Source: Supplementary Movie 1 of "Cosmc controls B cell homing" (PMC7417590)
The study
The authors delete Cosmc, a chaperone gene needed to extend O-glycans on proteins, only in B cells of mice, and test what this does to B cell development and to B cell traffic into lymph nodes and other organs.

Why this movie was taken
It is the wild-type control for intravital microscopy; a companion movie shows Cosmc-knockout B cells. Purified wild-type B cells were labelled with calcein and injected into the left femoral artery of an anaesthetised wild-type mouse, and the right inguinal lymph node was filmed by stroboscopic epifluorescence. Transferred B cells appear as bright dots within blood vessels; the vessels carry no fluorescent label here (a dextran dye was injected only after recording). Single grey-scale panel with black side bars. Field of view 1,339 x 1,331 µm. The printed clock runs from 00:02:28.094 to 00:02:58.393, about 30 s; many frames are repeats.

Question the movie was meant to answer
How do wild-type B cells behave as they travel through the blood vessels of the lymph node?

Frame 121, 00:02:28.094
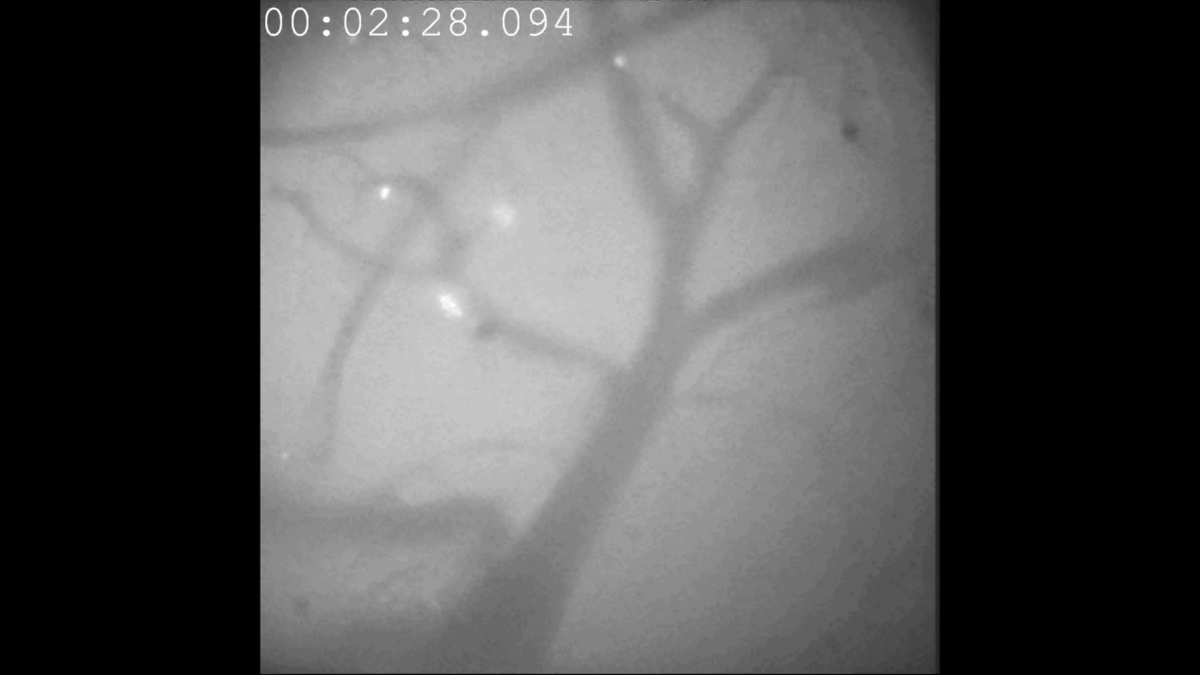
The inguinal lymph node's blood vessels are the entry route under test. Blood enters through arterioles, passes through capillaries and collects in venules that merge into larger veins. In lymph nodes generally, naive B cells leave the blood through high endothelial venules. L-selectin on the B cell tethers to sulphated, sialylated glycans on the endothelium, so the cell rolls; chemokines such as CCL21, CXCL12 and CXCL13 then activate integrins, mainly LFA-1, and the cell arrests before crossing the wall. This wild-type control sets the baseline for asking which step B cells lacking extended O-glycans might fail.

Here the unlabelled vessels stand out as dark branches against the tissue, probably because haemoglobin absorbs light. Side branches converge on a widening trunk, which suggests a venular tree draining into a collecting vein. A few calcein-labelled B cells are already present: one at a vessel junction, one on a small looping branch and fainter or defocused ones elsewhere. The brightest signal, beside the beginning of a side branch, spans tens of micrometres, too large for one lymphocyte, so it is probably several clustered cells, enlarged by glare. One frame cannot tell flowing, rolling and stuck cells apart; the cells that stay put will reveal adhesion.

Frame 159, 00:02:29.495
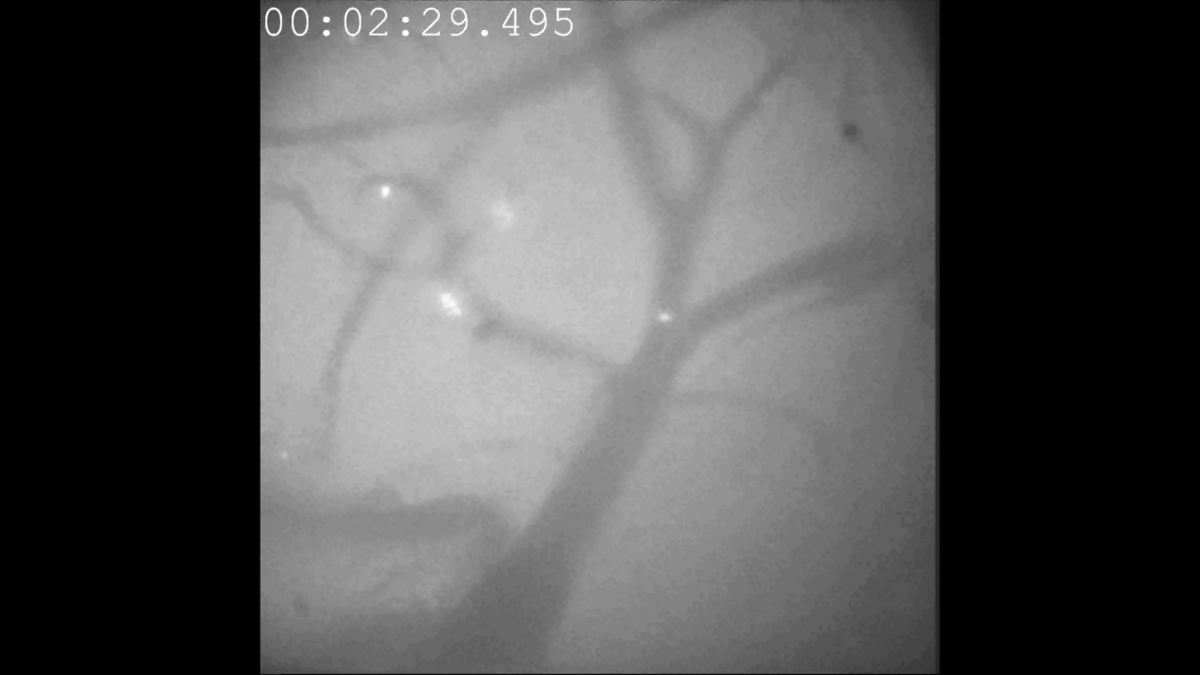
Blood is draining from the side branches into the widening trunk, which supports the venular reading, and the B cells here behave in three ways. One cell came in along the large tributary, joined the trunk and left through its wide end at roughly 1 mm/s without pausing, so flow carried it past with no sign of adhesion.

The cell first seen at the vessel junction probably travelled down its branch unevenly and is now at the confluence, near the trunk wall. Over the last 0.3 s it advanced only about 20 µm, a small fraction of the free cell's speed. Brief selectin tethers, most likely L-selectin binding endothelial glycans, would slow a cell this way, although slow flow beside the wall remains possible.

The cell on the looping branch and the bright cluster have not moved in 1.4 s. Firm integrin adhesion would explain that, but so would plugging of a narrow vessel, or cells already outside it.

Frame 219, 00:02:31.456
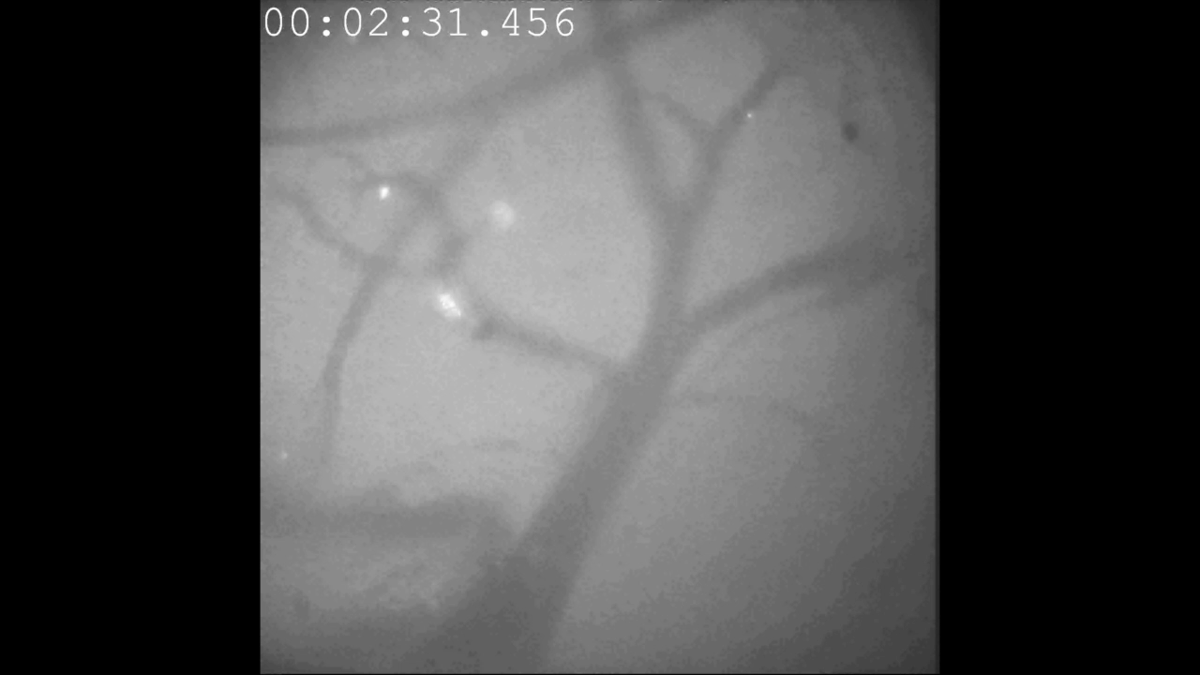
B cells are touching the venular wall without committing to it. The cell at the confluence kept creeping along the trunk's margin at about 115 µm/s for just over a second, roughly a tenth of the free cell's speed, which strengthens the rolling reading. Fast-breaking L-selectin bonds would allow such quick rolling. Near the mouth of the next side branch it let go: about 0.3 s later a cell, probably the same one, lay some 170 µm farther down the trunk, so it had sped up at least fivefold. It probably lost its last tethers, perhaps helped by inflow there. In lymph nodes generally, large collecting venules display less L-selectin ligand than the high endothelial branches upstream.

A second cell, faint at first, moved more slowly along the wall of a small upstream branch. It covered about 45 µm, mostly at 45 µm/s, and has stood still for the last 0.3 s, as expected for stronger tethering or slower local flow. By the loop, a defocused cell was swept on down the long curved vessel at nearly 2 mm/s, so that vessel carries fast blood. The looping-branch cell and cluster remain fixed after 3.4 s, consistent with arrest but not proof of integrin adhesion.

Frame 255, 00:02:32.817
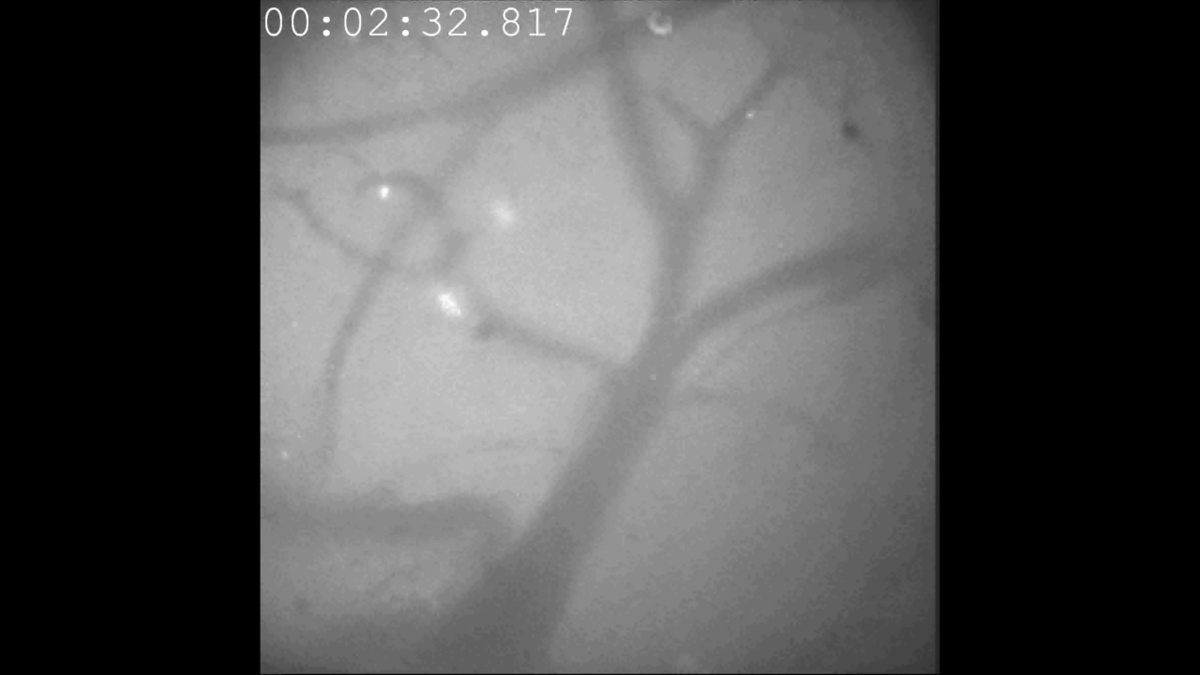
A B cell in the small upstream branch has gone from slow travel to a standstill, the first candidate here for a switch from rolling to arrest. It held the same position on the vessel wall throughout this 1.4 s, so its standstill now totals about 1.7 s. In high endothelial venules generally, endothelium-displayed chemokines signal through Gαi within a second or so to activate LFA-1, which then grips ICAM-1. That could be happening here, but a pause this short could also be a prolonged selectin tether.

Blood in the branch has not stopped and the stationary cell is not a plug: a second B cell appeared about 30 µm upstream and 0.12 s later was about 75 µm beyond it, overtaking at roughly 0.9 mm/s while the first stayed in place. A faint dot in the trunk 0.4 s later could be that cell, still carried at about 1.2 mm/s.

Another bright cell shot past beside the trunk at 1-2 mm/s where no vessel can be made out, probably in one at another depth. The looping-branch cell, the cluster and a defocused signal near the loop stayed put, so that defocused cell is probably lodged rather than passing.

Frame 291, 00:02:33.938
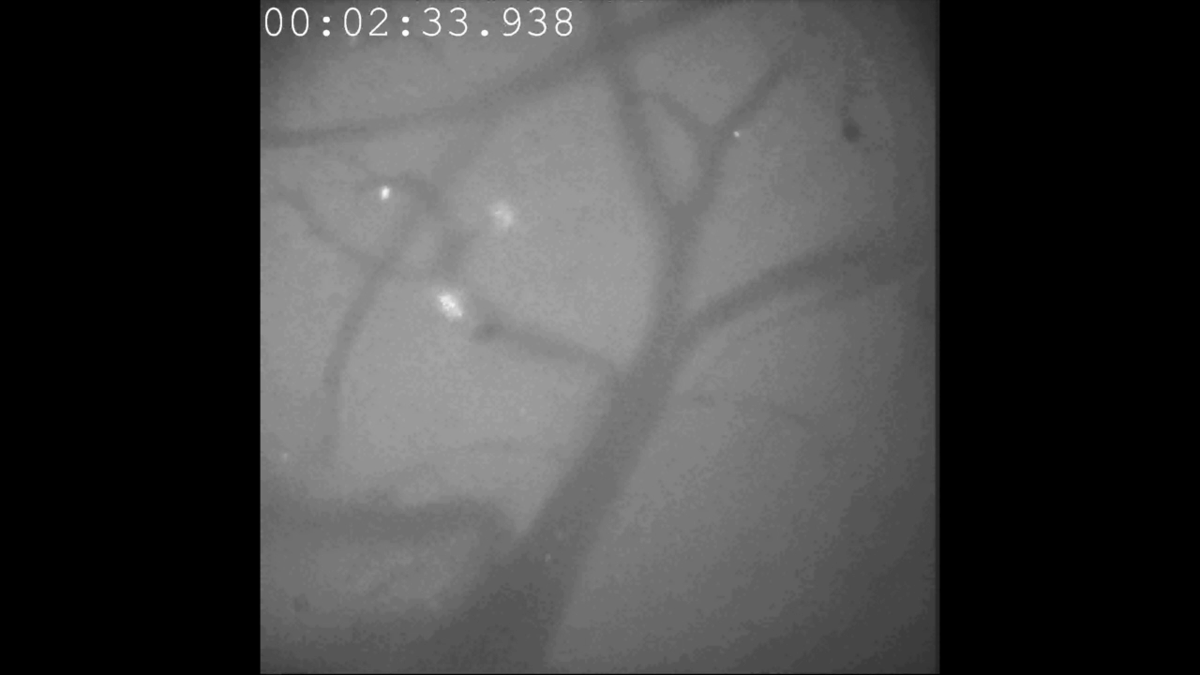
The B cell in the small upstream branch was not arrested after all. After holding nearly still for a further 0.4 s, a pause of about 2.1 s in all, it began moving again and covered about 45 µm along the same wall toward the branch junction, at first slowly and then at roughly 70-90 µm/s. This corrects the earlier suggestion of a switch to arrest: a reversible pause fits a cluster of selectin tethers, or integrin bonds too few or too weak to hold, better than stable LFA-1 adhesion. Another cell overtook it during the pause, so a complete obstruction cannot be the cause.

Meanwhile faint dots ran down the trunk at probably 1-2 mm/s, so flow there stayed brisk while this cell held the wall. A defocused cell by the loop was probably carried down the curved vessel at about 3 mm/s. That is faster than in the wider trunk, so the curved vessel may be a feeding arteriole. Another ring and a bright dot in the upper vessel were gone within a fraction of a second, suggesting passage without lasting adhesion.

The looping-branch cell, the cluster and the defocused cell nearby have now held for several seconds.

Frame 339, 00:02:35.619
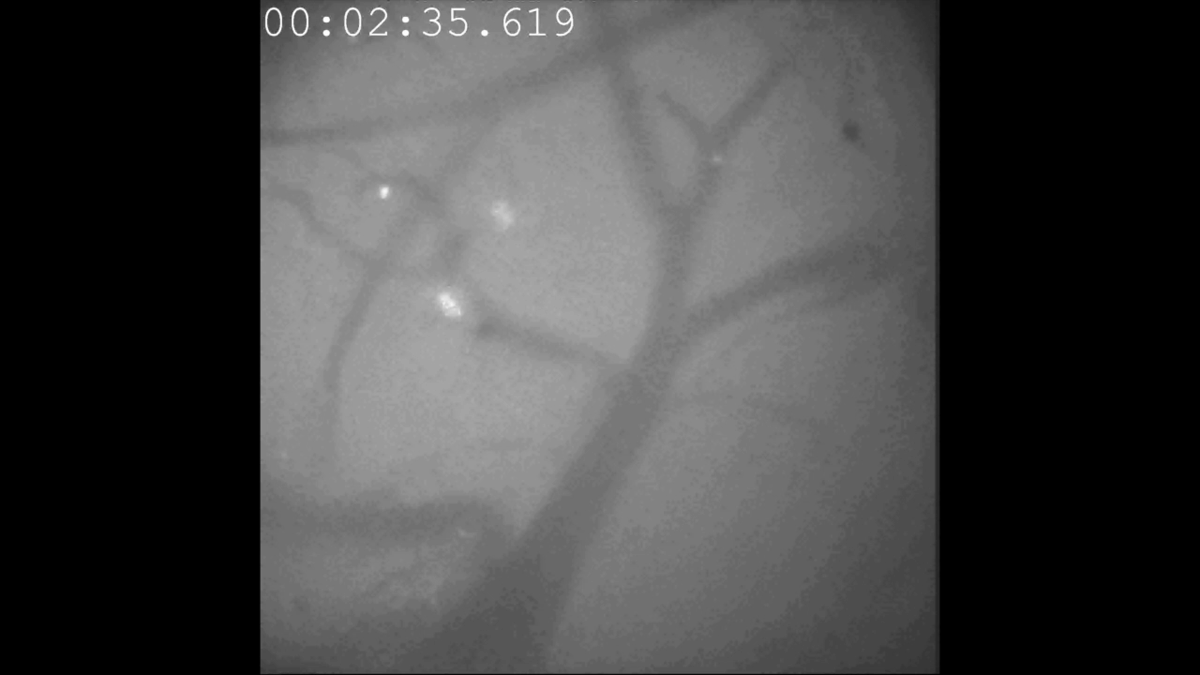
The B cell in the small upstream branch is rolling again, more slowly and steadily than in its last burst. It covered about 60 µm along the wall in 1.7 s, averaging nearly 40 µm/s with only momentary near-stops, and has reached the point where a small connecting vessel joins. That is about a twentieth of the roughly 0.9 mm/s at which another cell overtook it in this same branch. L-selectin bonds forming ahead as those behind break would explain the continuous braking; the slower blood beside the wall may contribute. The return to slow rolling after the earlier pause and burst suggests that adhesion strength fluctuates along the wall, perhaps with ligand density, rather than building toward arrest.

The looping-branch cell and the cluster have now held for 7.5 s, and the defocused cell near the loop is also unmoved. Their persistence contrasts with the rolling cell but still does not separate firm integrin adhesion from plugging or a position outside the vessel.

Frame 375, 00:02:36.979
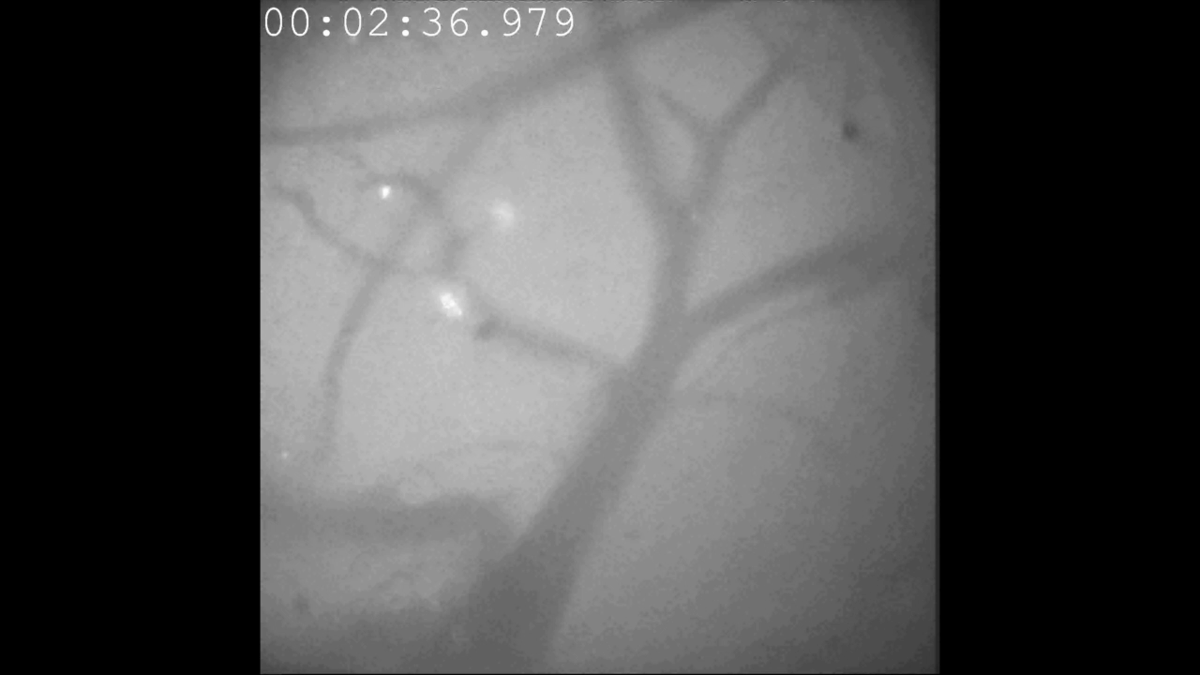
The B cell in the small upstream branch is still being braked by the vessel wall, but its hold loosened along the last stretch of the branch. It kept to about 40 µm/s for the first 0.5 s, then ran at roughly 140 µm/s for 0.7 s, with no lasting pause. It has now reached the fork where its branch joins the large upstream branch, still about 200 µm short of the trunk, and is slowing again. Over the whole interval it averaged about 90 µm/s, a tenth of free flow here. The first rolling cell also dropped to about 115 µm/s at this fork. That repeat suggests a local property of the vessel: a patch of L-selectin ligand, slow or disturbed flow where the streams meet, or both. The cell is dim, so short pauses could have been missed.

The looping-branch cell, the cluster and the defocused cell have stayed put, the first two now for almost 9 s. A dim dot beyond the lower end of the long curved vessel also held still throughout, possibly another lodged cell, though its vessel cannot be made out.

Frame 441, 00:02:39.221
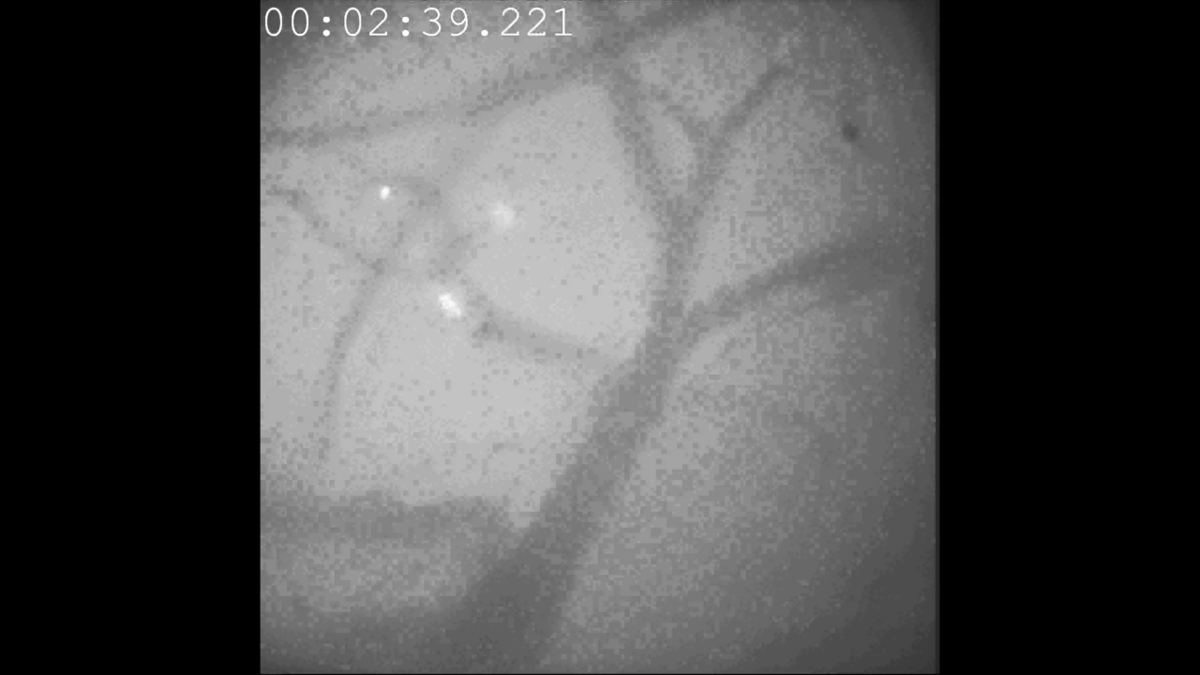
The rolling B cell nearly stopped at the fork and then let go in stages, so its contacts with the wall ended without arrest. It advanced only about 13 µm in 0.8 s, near 15 µm/s, then moved at about 130 µm/s for 0.4 s and at 0.3-0.5 mm/s through the confluence, until it could no longer be found in the upper trunk. A stepwise gain in speed fits the loss of one group of tethers after another, leaving the cell in the slow layer beside the wall. Its signal was weak, so the final passage into fast flow was not seen. No new cell can be followed rolling along the branches.

The looping-branch cell and the cluster have now held for 11 s without visible displacement, and the defocused cell is also unmoved. That far exceeds the roughly 2.1 s pause of the rolling cell, making a brief selectin tether unlikely. Lymph node intravital studies commonly require 20-30 s before scoring a cell as firmly stuck, and plugging or an extravascular position remains possible. The dim dot below the curved vessel stayed until at least 38.8 s; its absence now probably reflects image compression.

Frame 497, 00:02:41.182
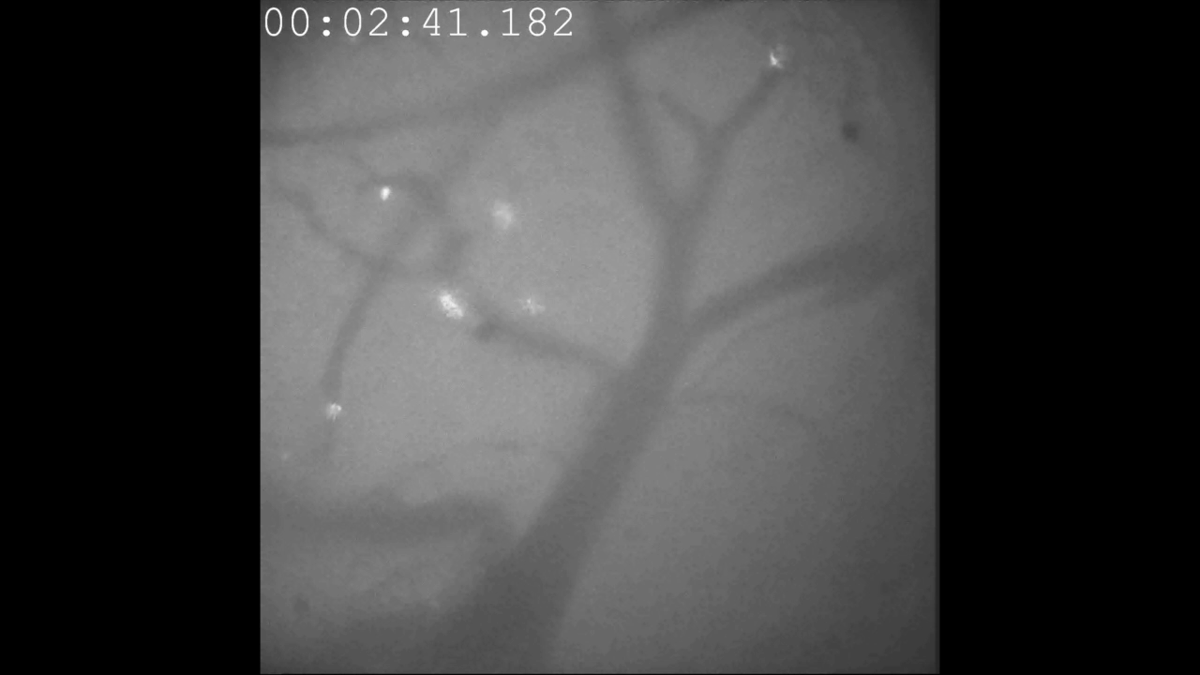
A B cell has caught on the vessel wall in the same small upstream branch that supported the earlier roller, this time near its far end. It appeared within 0.3 s, defocused, moved about 25 µm over the next 0.6 s while coming into focus, then stayed within a few micrometres for 1.2 s. Rapid slowing to a stop fits L-selectin capture followed by integrin activation, but the earlier roller paused longer and let go. Repeated braking here suggests this segment carries more adhesion ligand than the trunk, though geometry could contribute.

Another cell ran down the large upstream branch, past the fork and confluence, and out along the trunk at 1.0-1.5 mm/s without slowing, so neither site captures every cell. A third cell crossed between the curved vessel and the trunk at about 0.7 mm/s, then slowed sharply, drifted out of focus and almost stopped above the lower side branch. It probably follows an unresolved vessel at another depth. Cells also swept down the curved vessel at about 1.4-2.8 mm/s.

The looping-branch cell and cluster have held for 13 s. The dim dot below the curved vessel is visible again in place, so its absence was an imaging effect.

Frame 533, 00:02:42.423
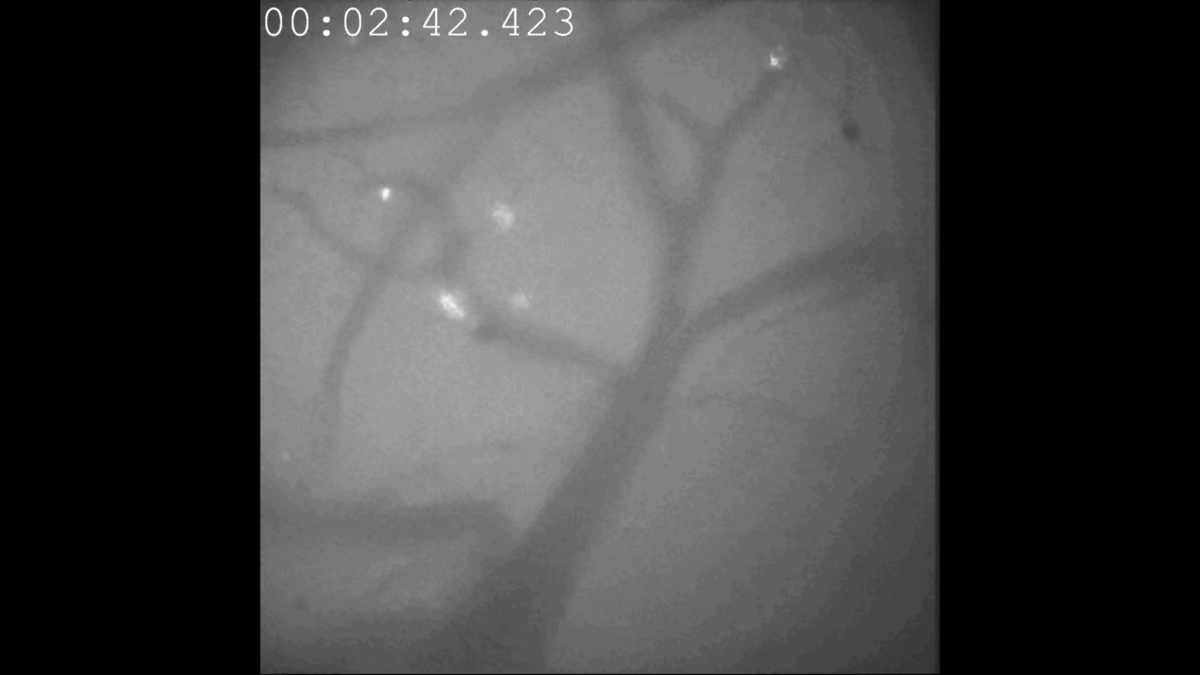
The B cell caught in the small upstream branch is moving toward arrest but has not yet proved it. It stayed within about 5 µm, less than one cell diameter, so its hold now totals roughly 2.5 s, slightly longer than the earlier roller's 2.1 s pause. That begins to favour chemokine-activated LFA-1 gripping ICAM-1 over a selectin tether alone, although obstruction in this narrow segment remains possible.

The cell in the curved vessel was gone within 0.3 s, so it was passing in the fast flow there. The defocused cell above the lower side branch barely moved for about a second, then began to creep toward the cluster, about 20 µm over the whole 1.2 s. At roughly 16 µm/s on average it is far too fast for a lymphocyte crawling through tissue, so it is probably rolling or drifting slowly in the unresolved vessel that brought it here at about 0.7 mm/s. Having travelled so much faster just before, it is probably braked, whether by tethers or by slower flow. Where its vessel leads cannot be seen.

The looping-branch cell and cluster have held for over 14 s; the defocused cell by the loop is also unmoved.

